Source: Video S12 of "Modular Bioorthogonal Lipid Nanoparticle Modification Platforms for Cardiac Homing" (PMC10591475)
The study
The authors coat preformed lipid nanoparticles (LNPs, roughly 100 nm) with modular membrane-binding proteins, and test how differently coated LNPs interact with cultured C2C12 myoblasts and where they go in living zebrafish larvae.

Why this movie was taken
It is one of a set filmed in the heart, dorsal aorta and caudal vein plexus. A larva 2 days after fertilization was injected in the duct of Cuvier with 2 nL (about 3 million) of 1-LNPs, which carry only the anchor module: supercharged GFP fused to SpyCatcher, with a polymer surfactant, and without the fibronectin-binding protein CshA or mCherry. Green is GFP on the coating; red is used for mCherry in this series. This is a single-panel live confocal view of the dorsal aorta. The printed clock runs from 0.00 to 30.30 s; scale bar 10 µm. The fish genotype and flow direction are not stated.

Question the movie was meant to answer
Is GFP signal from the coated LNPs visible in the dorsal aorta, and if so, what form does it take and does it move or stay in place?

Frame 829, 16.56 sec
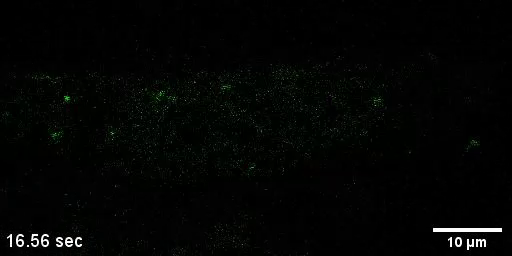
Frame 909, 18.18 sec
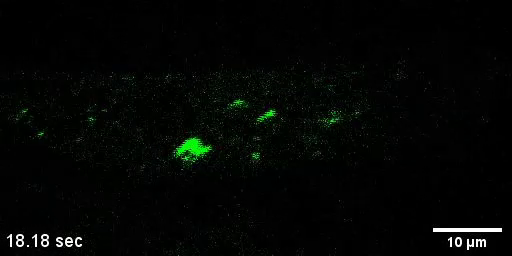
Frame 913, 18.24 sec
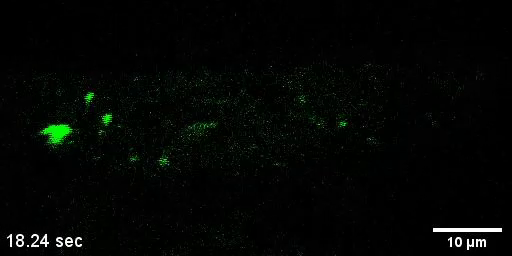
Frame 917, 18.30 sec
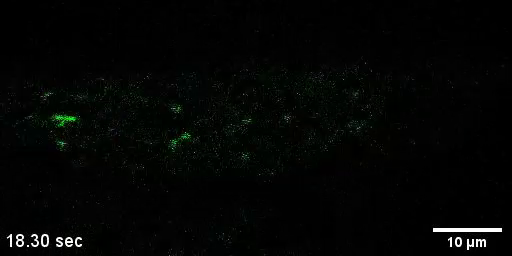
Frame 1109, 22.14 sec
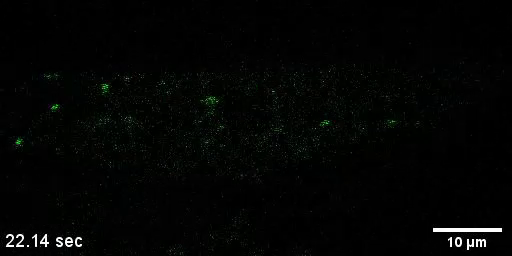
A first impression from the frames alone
GFP-bearing bodies nearly stop and then release, repeatedly, on one side of the aorta. Seen in frames and stepwise tracks: three bodies (about 17.5-17.9, 19.7-20.0 and 23.8-23.9 s) fall below about 20 µm/s beside this margin and then leave, while mid-vessel foci still move at about 230-240 µm/s. The 19.92 s body lies in the same stretch of wall as margin bodies at 17.34 and 19.02 s. Established knowledge: drag slows flow near a wall, but a body several µm wide would rarely almost stop for 0.1-0.3 s without contact. At 2 days the aortic floor also contains endothelium bulging as it forms blood stem cells. Inference: this stretch may be a locally sticky or uneven patch, or a low-shear pocket where the wall bows outward, giving transient tethering without CshA. Whether this margin is the floor is not stated.

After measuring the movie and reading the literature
Particle clumps briefly slow beside both aorta walls
In one zebrafish aorta, 8 of 68 tracked green clumps near the vessel walls slowed to a crawl for a fraction of a second, at both walls, and whether slow fluid or brief contact caused it was not tested.

The cause could not be tested: these movies hold no inert beads, endothelial label or depth information. What follows is one fish, one plane, 30 s.

Green foci stream from right to left. Of 68 foci tracked close to the walls, 8 have a slow stretch at or below 22 µm/s: 3 of 16 at the lower wall and 5 of 52 at the upper (p=0.38). The first reader's claim that this belongs to one side is therefore not supported, nor is a single site, since the lower events fall at two places.

The three named passages are there. Body A slides along the lower margin, slowing from 94 to 12 µm/s and rising to 59, but never stops. Body B stays within 5 pixels for three images (8-12 µm/s), then leaves at 67. Body C, faint, slows to 8-11 and leaves at 88 µm/s. Shuffled frame orders rarely produce such chains at this margin (4 seen, 0.2 expected). At that strict limit the upper wall does not exceed chance (1 seen, 0.7 expected), so lower-wall events are the more secure and some side difference may exist. Absolute speeds depend on a printed clock that disagrees with Methods.

In A-C, speed falls as the body lies deeper at or beyond the mean lumen edge (Spearman -0.78, 28 non-independent steps). This fits slow fluid in a shallow bow and corner of the lower wall, and A's smooth course favours it. But contact would give the same relation, B and C release within a step, and upper-wall bodies slow without a visible recess. Ordinary near-wall slowing is my best reading, at about 60%; brief tethering stays possible at about 20%. A slack phase of the heartbeat may contribute: flow seems to dip during A but not B or C, and no clean beat could be shown.

The 1:3-LNP aorta gave 0 of 9 slow tracks, too few to differ (p=0.59), though a looser test found two slow chains there. The 1:2-LNP aorta gave no near-wall tracks.

The paper's text, Figure 6, zebrafish Methods and Figure S27 report granular GFP in circulation; I found no tracks or wall events. The nearest paper opened, PMC8384253, shows vesicles carried in zebrafish aortic flow. What remains new is a description of 8 slow tracks in one fish.

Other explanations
Brief tethering or rolling on the wall: about 20%. For: near-stop and abrupt release in B and C; excess of strict slow chains at the lower wall only (4 against 0.2). Against: A never stops; slow stretches at both walls; two lower places, not one. Untested: endothelial label, bead control.
Slack phase of pulsatile flow as sole cause: about 12%; plausible contributor. For: flow estimate dips near 17.7 s during A; the 28.1-28.4 s upper-wall body speeds up while other foci do. Against: no dip at B or C; no clean beat in the autocorrelation; concurrent tracks do not change speed together (34 pairs, rho -0.05, p=0.78). Weak test at 0.06 s sampling.
Out-of-plane motion or different foci linked by chance: about 8%. Against: shuffled nulls. C and B's second slow-down are weakest. Out-of-plane motion cannot be measured in one plane.
Hemogenic bulge: untestable; orientation is not stated and no endothelial marker is shown.

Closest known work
Nearest opened: PMC8384253 (passages): endogenous vesicles moving with flow in the zebrafish dorsal aorta, with static vesicles near the pericardial wall. Same setting; the passages read give no near-wall slow-then-release tracks in the aorta. What is left as new is only the description of 8 such tracks in one fish.
PMC8222393 (opened, passages): tumour cells arrest in flow-permissive zebrafish vessels; differs in size, site and duration.
PMC9251365 (opened, passages): dorsal-aorta peak red-cell speeds 1.7-2.7 mm/s at 2 dpf, parabolic profile assumed; fast phases may be missed here.
PMC8085226 (opened, search passages only): a mechanical model of aorta shape change during blood stem cell formation; no particles in what I read.
PMC4968475 (abstract only): spheres near a plane in flow.

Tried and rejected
Slow pairs by zone without tracking: lower 19 against a null of 9.5 (max 13), upper 28 against 24.3 (max 31), mid 182 against 168.9; weak lower excess only (run then failed for later movies). Heartbeat search: no clean beat in Viterbi estimate or autocorrelation, though one isolated bump at about 1.8 s lag exceeded its null; Lomb-Scargle on wall speeds peaked near 1.0-1.1 Hz just above the shuffle limit, not trusted because steps within tracks are correlated and positions differ; the last periodogram crashed. Lower margin position varied between 172 and 182 px, the 182 coinciding with body A; wall motion is not excluded. Two slow chains at the lower wall in movie 009 at <=31 µm/s (null 0) were not counted by the stricter track test: 3.90 s (about 10 px steps) and 16.14 s (x 318, 305, 304); they hint that slowing is not unique to this fish. A check failed, replaced by a check.

